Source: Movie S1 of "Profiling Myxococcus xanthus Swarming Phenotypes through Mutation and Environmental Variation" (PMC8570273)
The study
Myxococcus xanthus is a predatory bacterium that moves over surfaces as a multicellular swarm, using two motility systems (adventurous and social). The authors record swarms of the wild type and of 50 single-gene disruption mutants on different surfaces and food sources.

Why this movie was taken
It shows the wild-type strain, DK1622, in the 25-hour assay. There are four labelled panels: 0.4% (soft) agar, top left; a lawn of prey Escherichia coli spotted on 1.5% agar, top right; 1.0% agar, bottom left; 1.5% (hard) agar, bottom right. The three agar-only plates contain the nutrient medium CTTYE; the prey plate is buffered TPM agar. A 2-µl spot of cells (about 3 mm across) was incubated for 2 h at 32°C, then filmed at its edge in bright field, without fluorescent markers. The empty field lies in the direction of possible expansion; the prey view starts with more of the swarm in frame. Images were taken every 60 s for 25 h; the movie has fewer frames. No clock or scale bar is visible.

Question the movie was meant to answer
How do the edge, interior and position of a wild-type swarm change over time on each surface, and do the surfaces differ?

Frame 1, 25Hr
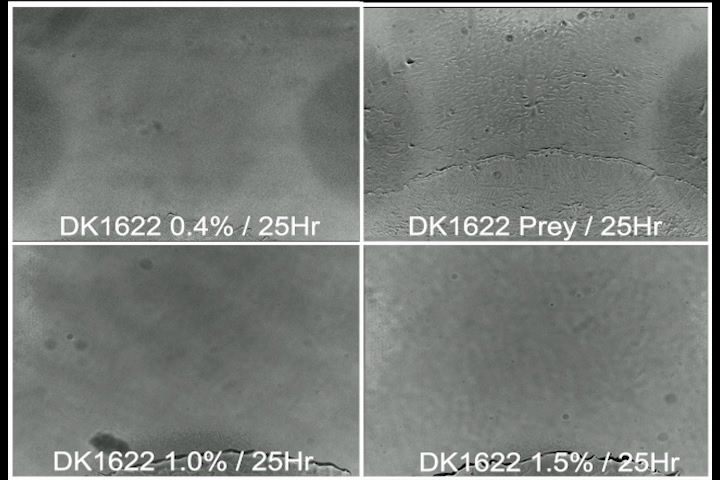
Each swarm is a population of rod-shaped Myxococcus xanthus cells moving by two systems. From other work, adventurous motility drives cells, even isolated ones, with Agl–Glt motors coupled to the surface at focal adhesions. Social motility pulls grouped cells together as type IV pili bind exopolysaccharide and retract. Adventurous motility generally does better on firm agar and social motility on soft, wet agar, so the stiffness series shifts the balance between them in one wild-type strain. CTTYE supplies nutrients directly; on buffered TPM, the cells must feed mainly by killing and lysing E. coli on contact.

The swarms are near their starting state, since "25Hr" names the assay rather than elapsed time. On 1.0% and 1.5% agar the cells still form a compact colony with a sharp, curved margin, and no flares reach into the open agar. A faint grainy zone just outside both margins could be early outward-moving cells, residue from the spot or an optical effect. A dark, blurred body lies apart from the 1.0% margin, so it is more likely debris or a flaw in the agar than part of the swarm. On 0.4% agar only a low, irregular margin has entered view. On prey, the swarm probably lies inside the arched boundary, with the rippled lawn beyond it; texture on both sides makes cell identity uncertain. One frame cannot show movement or killing.

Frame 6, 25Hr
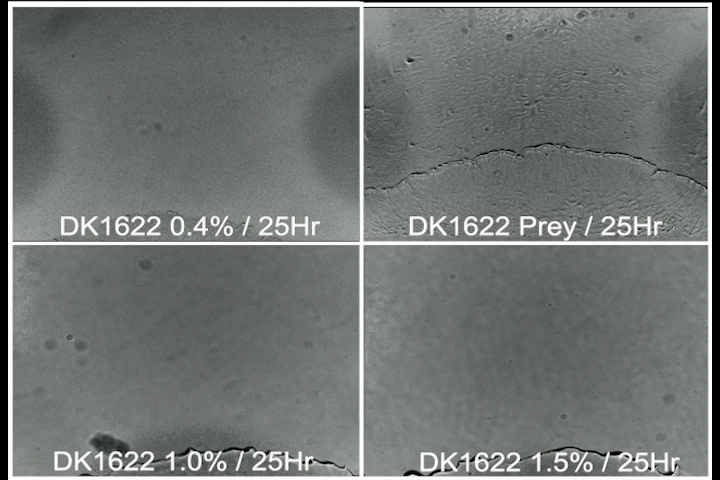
The swarms have begun a slight outward spread, clearest on prey, where the arched boundary has moved a little farther into the lawn relative to fixed marks and become darker and more continuous. The cells behind it are probably pushing forward as a group, but swelling or drying of the spot, or a focus change, could contribute. The lawn ahead keeps its rippled texture, so killing is not yet visible.

On 1.5% agar the margin also sits slightly farther out and spans more of the field. The 1.0% margin has barely advanced but is more scalloped, perhaps because cells are starting to leave in local groups. The grainy zone ahead of it has not moved outward, which weakens the idea that it is a front of migrating cells. On 0.4% agar the low edge shows faint rounded lobes with little net advance. No flares extend yet, so a surface preference cannot be judged.

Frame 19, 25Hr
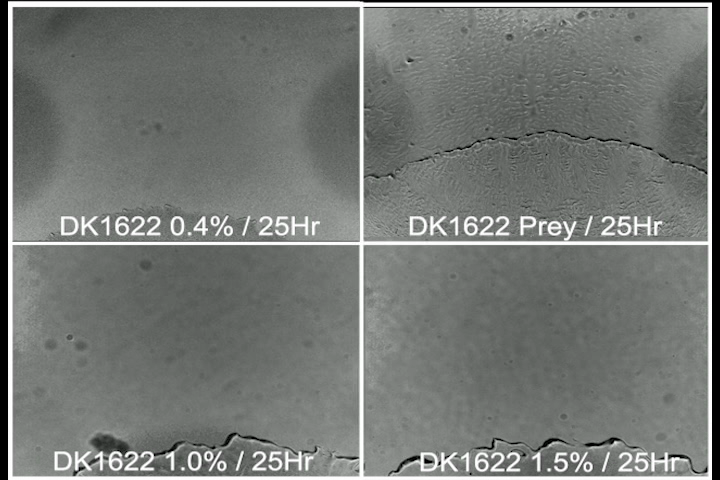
The swarms on firmer agar have gone from a nearly even margin to advancing in local groups. On 1.0% and 1.5% agar, short, blunt projections push out while the margin between them lags. On 1.5% agar, thin looped outlines also appear ahead of the lagging stretch and are then overrun by a thicker margin, leaving a trace inside the swarm. These are probably small groups of scouting cells using adventurous motility, with denser followers filling in behind, though slime alone could draw part of the outline. The thicker projections are probably cohesive rafts held by pili and exopolysaccharide; growth on CTTYE may contribute. On 1.0% agar the margin is now moving into the stationary grainy zone, further evidence that the zone is not a migrating front.

On prey, the front moves steadily into the lawn and its notches fill in, making a collective advance more likely than swelling or a focus change. The lawn's own ridges stay fixed ahead of it, whereas behind it the swarm interior develops short ridges stacked in radial rows that change from image to image. These could be early rippling, known from other work as waves of reversing cells induced by prey. Such waves pass about every 10 minutes (PMC3459850), probably too fast for these widely spaced images to follow. On 0.4% agar the small lobes creep out only slightly.

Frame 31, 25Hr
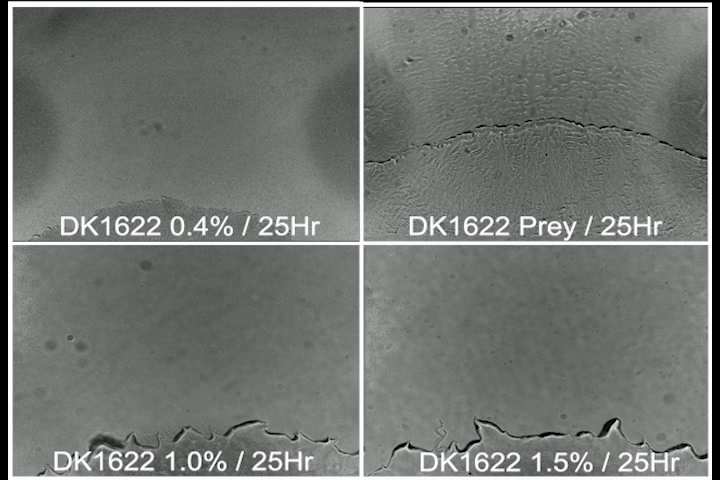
On 1.5% agar, the swarm's blunt groups are turning into flares. Two bulges have sharpened into pointed flares while the margin between them advances more slowly and flattens, as expected if cohesive groups lead and neighbours follow. Beside one flare, a thin, winding strand appears and lengthens ahead of the margin. It is probably a small file of cells using adventurous motility and following slime trails, though single cells are not resolved and part of it may be slime. On 1.0% agar the margin breaks into hooked projections and also advances; late in the interval a faint, curled strand appears between two of the hooks, so thin scouting is not confined to the hardest agar.

The 0.4% swarm now spreads as a broad, low, finely lobed sheet, more clearly than before. This even front fits pili-driven group movement on wet agar, but growth may contribute.

On prey, the front keeps advancing as one smooth arc. The ridges behind it rearrange and lose some of their stacked order, so they are dynamic, but travelling ripples remain unproven. The lawn ahead stays textured.

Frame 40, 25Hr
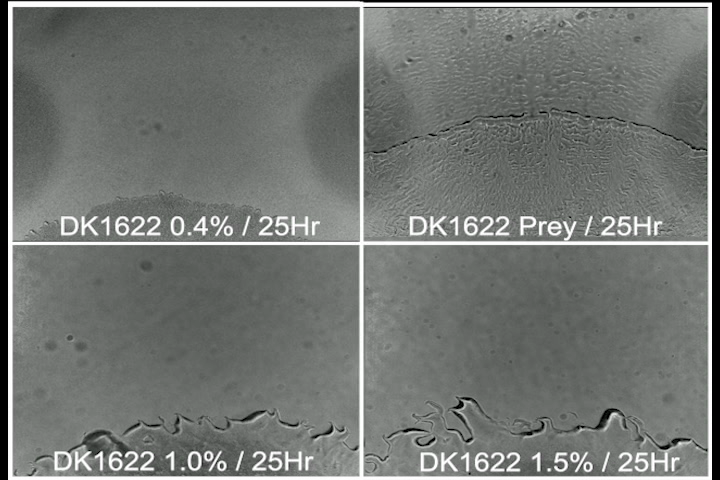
The swarm on 1.5% agar is shifting from blunt bulges to branching flares. The leading flare lengthens into a finger with a forked tip, and the thin strand beside it branches and opens into loops late in the interval. Slime alone would not keep extending and branching, so the strand very likely contains moving cells. Faint loops also spread from the lagging margin, and an arc appears just ahead of it. Their weak contrast suggests thin cell layers, probably small groups driven by adventurous motility and held together by pili and exopolysaccharide. The second flare instead becomes blunter, so flares do not all extend steadily.

On 1.0% agar, more and finer hooked projections form as the whole margin advances. Two hooks are bridged by a thin loop, and the pocket enclosed behind it nearly fills, so the swarm is already closing gaps by linking neighbouring groups. The 0.4% swarm creeps outward as a low sheet with more distinct edge lobes, still without long flares.

On prey, the front keeps moving as an arc but develops a small central step. Dense, partly stacked ridges re-form behind it, consistent with rippling, though wave travel remains unproven.

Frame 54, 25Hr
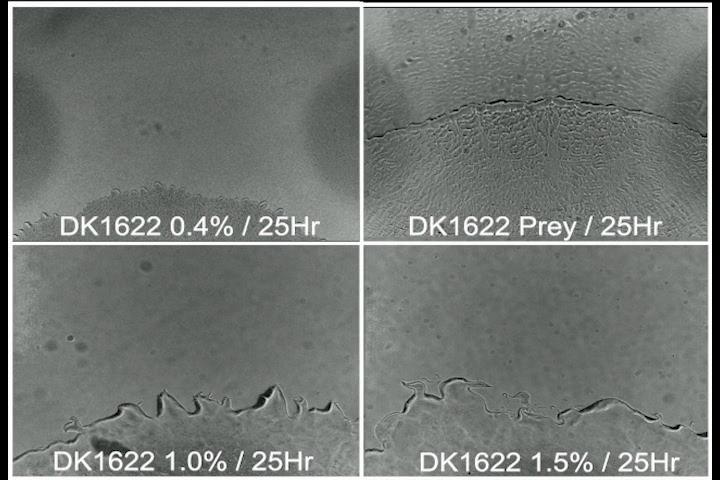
On 1.5% agar, the swarm is now filling in behind its scouts. The forked finger and neighbouring strands merge into one broad lobe, and the gap enclosed between them shrinks and closes. Following cells probably spread sideways along slime trails and cohere through pili and exopolysaccharide, though growth may help. The second flare also widens and flattens, so flares here are transient. Fine new loops still extend from the flank and lagging margin.

The 1.0% swarm instead sharpens its hooks into tall, pointed flares, with thin strands at some tips. At its flank the swarm surrounds the dark body that has lain beside it from the start. A dome swells over the body and then flattens, leaving it unmoved inside the swarm, so the body is an obstacle rather than a cell mass; the dome is probably cells and fluid held briefly against it.

On prey, the whole arc advances steadily, and a narrow, smoother rim, probably a thinner leading cell layer, now stands out ahead of the ridges. Ridges just behind it become coarser and more net-like, while those deeper in stay finer, perhaps reflecting recent prey contact. Wave travel and killing remain unproven. On 0.4% agar, the sheet creeps on, with more distinct lobes.

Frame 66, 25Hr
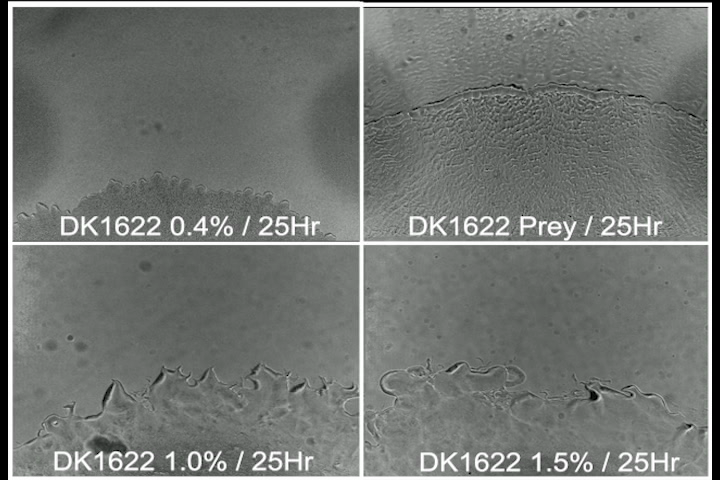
The swarms on both firmer agars are advancing by sending out flares, bridging the gaps between them and absorbing them. On 1.0% agar, neighbouring flares widen and join late in the interval. Thin strands appear in the gaps first, and old margins remain as seams inside the swarm, while a flank bulge sharpens into a new flare. Flares are therefore transient here too, so the contrast drawn earlier with 1.5% agar was partly one of timing. Small scout groups probably lay slime trails that cohesive followers then fill, with growth possibly helping.

On 1.5% agar, the leading lobe spreads mainly sideways, and its narrow ends round into broad, thin loops. A dark spot appears at the second flare, probably a local cell pile-up or trapped fluid, as new strands extend beyond it.

On prey, the arc still advances, but its central step deepens into a notch, showing locally uneven progress. The stacked ridges behind it give way to a finer net, again without proof of travelling waves. On 0.4% agar, the lobes grow rounder and more separate as the sheet creeps outward.

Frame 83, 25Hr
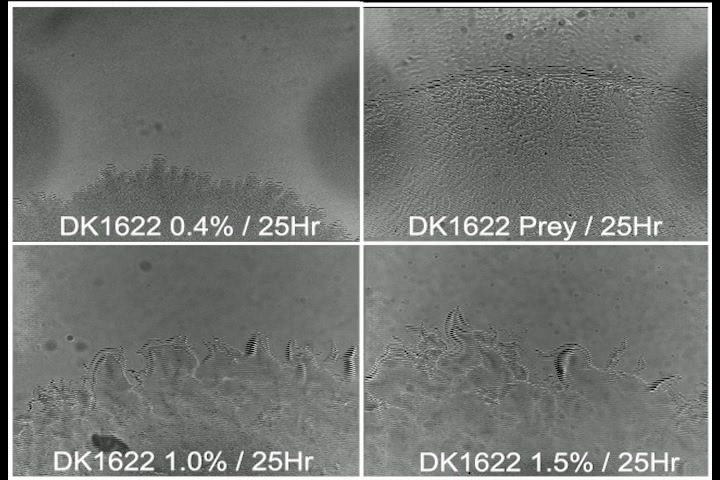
The swarm on 1.5% agar begins another round of flaring. Its broad, smooth lobe first sprouts fine loops and branches along its crest, then one group surges into a tall, bent flare while the rest fills in behind. A widened lobe can therefore send out new scouts, probably where small groups escape the cohesion of pili and exopolysaccharide. The dark spot at the second flare gives way early to a hook that swells into a rounded, dark-edged flare, favouring a cell pile-up over trapped fluid.

On 1.0% agar, flares mostly broaden into blunt columns as the whole margin advances; the flank breaks into fine frills. On 0.4% agar, the front moves nearly twice as fast as before while its lobes lengthen into short, rounded fingers. They stay side by side, consistent with cohesive group movement; denser, thicker lobes may now pull harder together, but growth could also contribute.

On prey, the central notch fills in as the arc advances at an unchanged pace, so that lag was temporary. The inner ridges rearrange again, without proof of travelling waves. The comb-like edges now are interlacing, not cell files.

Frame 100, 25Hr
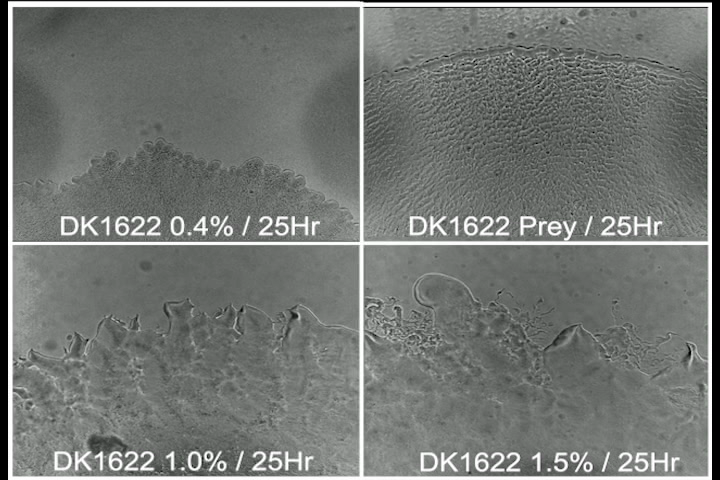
The swarm on 1.5% agar now advances in two ways at once. One cohesive group drives the bent flare forward, first with a dense, dark tip. The flare then swells sideways into a smooth, rounded head, probably as followers crowd in behind the tip. On either side of it, and beyond the second flare, cells instead spread as lacy nets of loops, with thin, curling strands ahead. This suggests that dense rafts and small, probably adventurous groups coexist in the same swarm, perhaps sorted by local cell density. The second flare widens from a hook into a broad cone.

On 1.0% agar, flares keep arising and merging as the margin advances; at one flank they are replaced by a smooth edge. On 0.4% agar, the short fingers widen and partly fuse into scalloped lobes, so those fingers were transient too, yet the front keeps its faster pace.

On prey, the arc advances steadily, and the narrow, smoother rim persists ahead of the ridges. It moves with the front while the ridged zone follows close behind, so ridging probably needs more cells or more time than the leading layer has had. Ridges grow coarser across the interior, but wave travel and prey killing remain unproven.

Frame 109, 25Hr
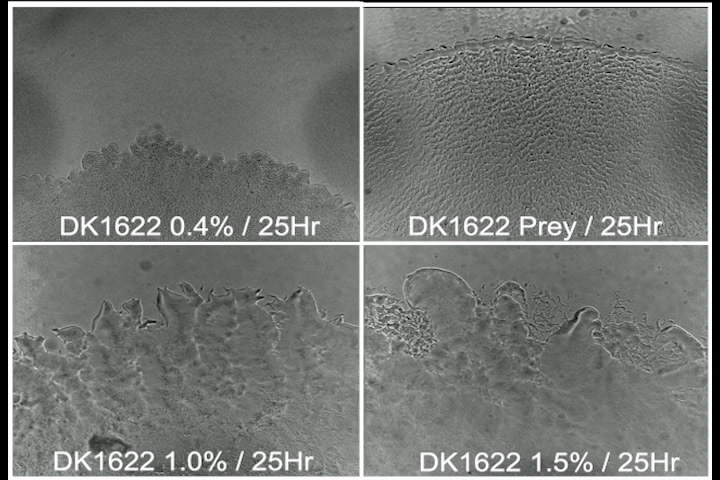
The swarm on 1.0% agar is consolidating its flares into one broad front while starting new ones from it. Central flares join sideways, leaving their old boundaries as internal seams, and the merged crest sprouts many fine, hooked tips. Small projections also break the flank edge that had become smooth, so smoothness was only a pause. Followers probably fill the gaps cohesively while small groups keep escaping at the rim.

On 1.5% agar, a narrow finger rises beside the rounded head, then thickens into a column, consistent with scouts being joined by followers. The head itself mostly widens, absorbing its neck. The cone grows a curled, dark tip, probably a dense raft pushing out, and the lacy nets on either side become denser as their gaps fill with cells.

On prey, the arc advances again, but its rim becomes beaded and ridges now lie closer behind it; wave travel and prey killing remain unproven. On 0.4% agar, the lobes round and crowd together while the front keeps advancing at nearly its earlier pace, so rounding is a change of shape rather than a halt.

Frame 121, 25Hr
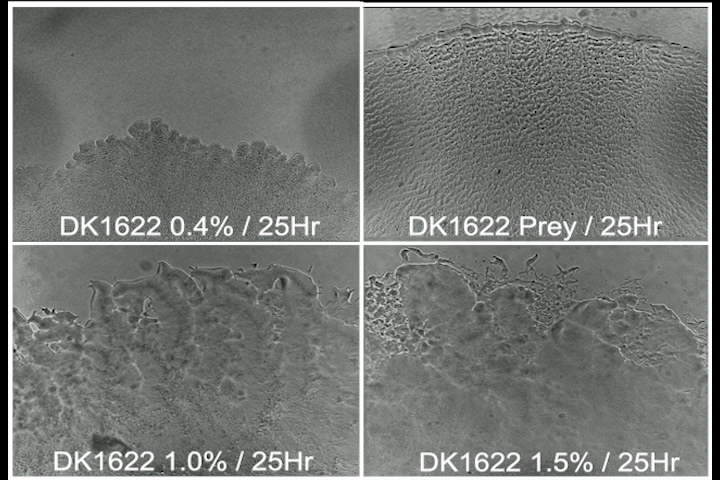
The firmer-agar swarms are closing their gaps and pushing the whole margin past them. On 1.0% agar, the fine hooked tips lasted only briefly: flares broaden and join sideways into a nearly continuous crest. The old edges remain inside as curved seams, and a shrinking pocket marks a gap not yet filled. Cohesive followers probably do this filling, with growth possibly helping, while small flares still form at the far flank.

On 1.5% agar, the cone's curled tip unrolls into a broad dome, and the neighbouring net becomes enclosed behind a continuous margin, so loops can be an early stage of a sheet. The rounded head stops rising smoothly; a small bud and a strand appear on its crest, and the strand lengthens into a curled loop. The narrow column is overtaken by loops and thicker, branched strands.

On prey, the arc advances and its beaded rim becomes smoother and more continuous; wave travel and killing remain unproven. On 0.4% agar, lobes again lengthen slightly, with deeper clefts between them.

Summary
*Myxococcus* cells expand as a cohesive swarm, probably combining adventurous Agl–Glt propulsion with social pulling by pili on exopolysaccharide; growth may add to this. No clock is visible, so I use the order of the five frames. The movie holds 29 distinct images, about 50 minutes apart if they span the 25 h.

All four swarms start with low or smooth margins (first frame). By the second, groups on 1.0% and 1.5% agar have pushed out projections, and thin loops or strands lead on 1.5%. By the third, flares sharpen on 1.0% while some on 1.5% have already widened into lobes. By the fourth, 1.5% agar carries a rounded head, a cone and lacy nets together. By the last, gaps are largely filled and old margins persist as seams on 1.0%. On 0.4% agar, the swarm advances as a sheet with short, changing lobes. On prey, it advances as one arc, and ridges come to cover its interior.

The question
The movie largely answers this for these four swarms. On firm agar, flares extend, widen and merge, with the most strands and loops on 1.5% (second to fifth frames). The 0.4% edge stays scalloped and its interior fine-grained (third to fifth). The prey front stays continuous, with a ridged interior (second to fifth).

The two firm-agar margins advance similarly and farthest. If magnifications match, the prey front covers about two thirds of that distance and the 0.4% front about half. Their timing differs: the prey front keeps one pace throughout, the firm-agar margins start slowly and advance nearly twice as fast once flaring, and the 0.4% front speeds up only after mid-movie. One swarm per surface, unequal starting views and no scale or clock prevent absolute rates. The prey plate also differs in nutrition.

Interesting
First, dense flares and lacy nets coexist on 1.5% agar (fourth frame), and some nets later become enclosed. Local cell density or slime may decide between scouting and sheet formation. I am confident of the pattern, not the cause. Test with single-cell tracking of sparse fluorescent cells, varied starting density, and adventurous- or social-motility mutants.

Second, the 0.4% swarm advances least and sends out no long flares. This fits other work: on polyacrylamide gels, wild-type colonies spread faster and protrude more on stiffer surfaces, and the stiffness response is lost without adventurous motility (PMC11752065). Soft agar may therefore remove adventurous thrust here, leaving slower pili-driven spreading; wetness or nutrient supply could also matter. Confidence is moderate for the ranking and low for the cause. Test with replicates, controlled drying, and *pilA* and adventurous-motility mutants on the same agars.

Third, ridges on prey spread through the interior while a narrow, smoother rim stays at the front from about mid-movie. The lawn's own ridges stay fixed until the front reaches them, whereas those behind it rearrange between successive images, so the interior pattern is made by the swarm rather than simply inherited from the lawn. Ridging may need higher cell density or time since prey contact. I am confident of the rim, but only moderately that the ridges are travelling ripples: predatory waves have a period of about 10 minutes (PMC3459850), which this sampling is too sparse to follow. Test with imaging every minute or two and kymographs, fluorescent prey with a lysis marker, prey-free TPM, and *frz* reversal mutants.

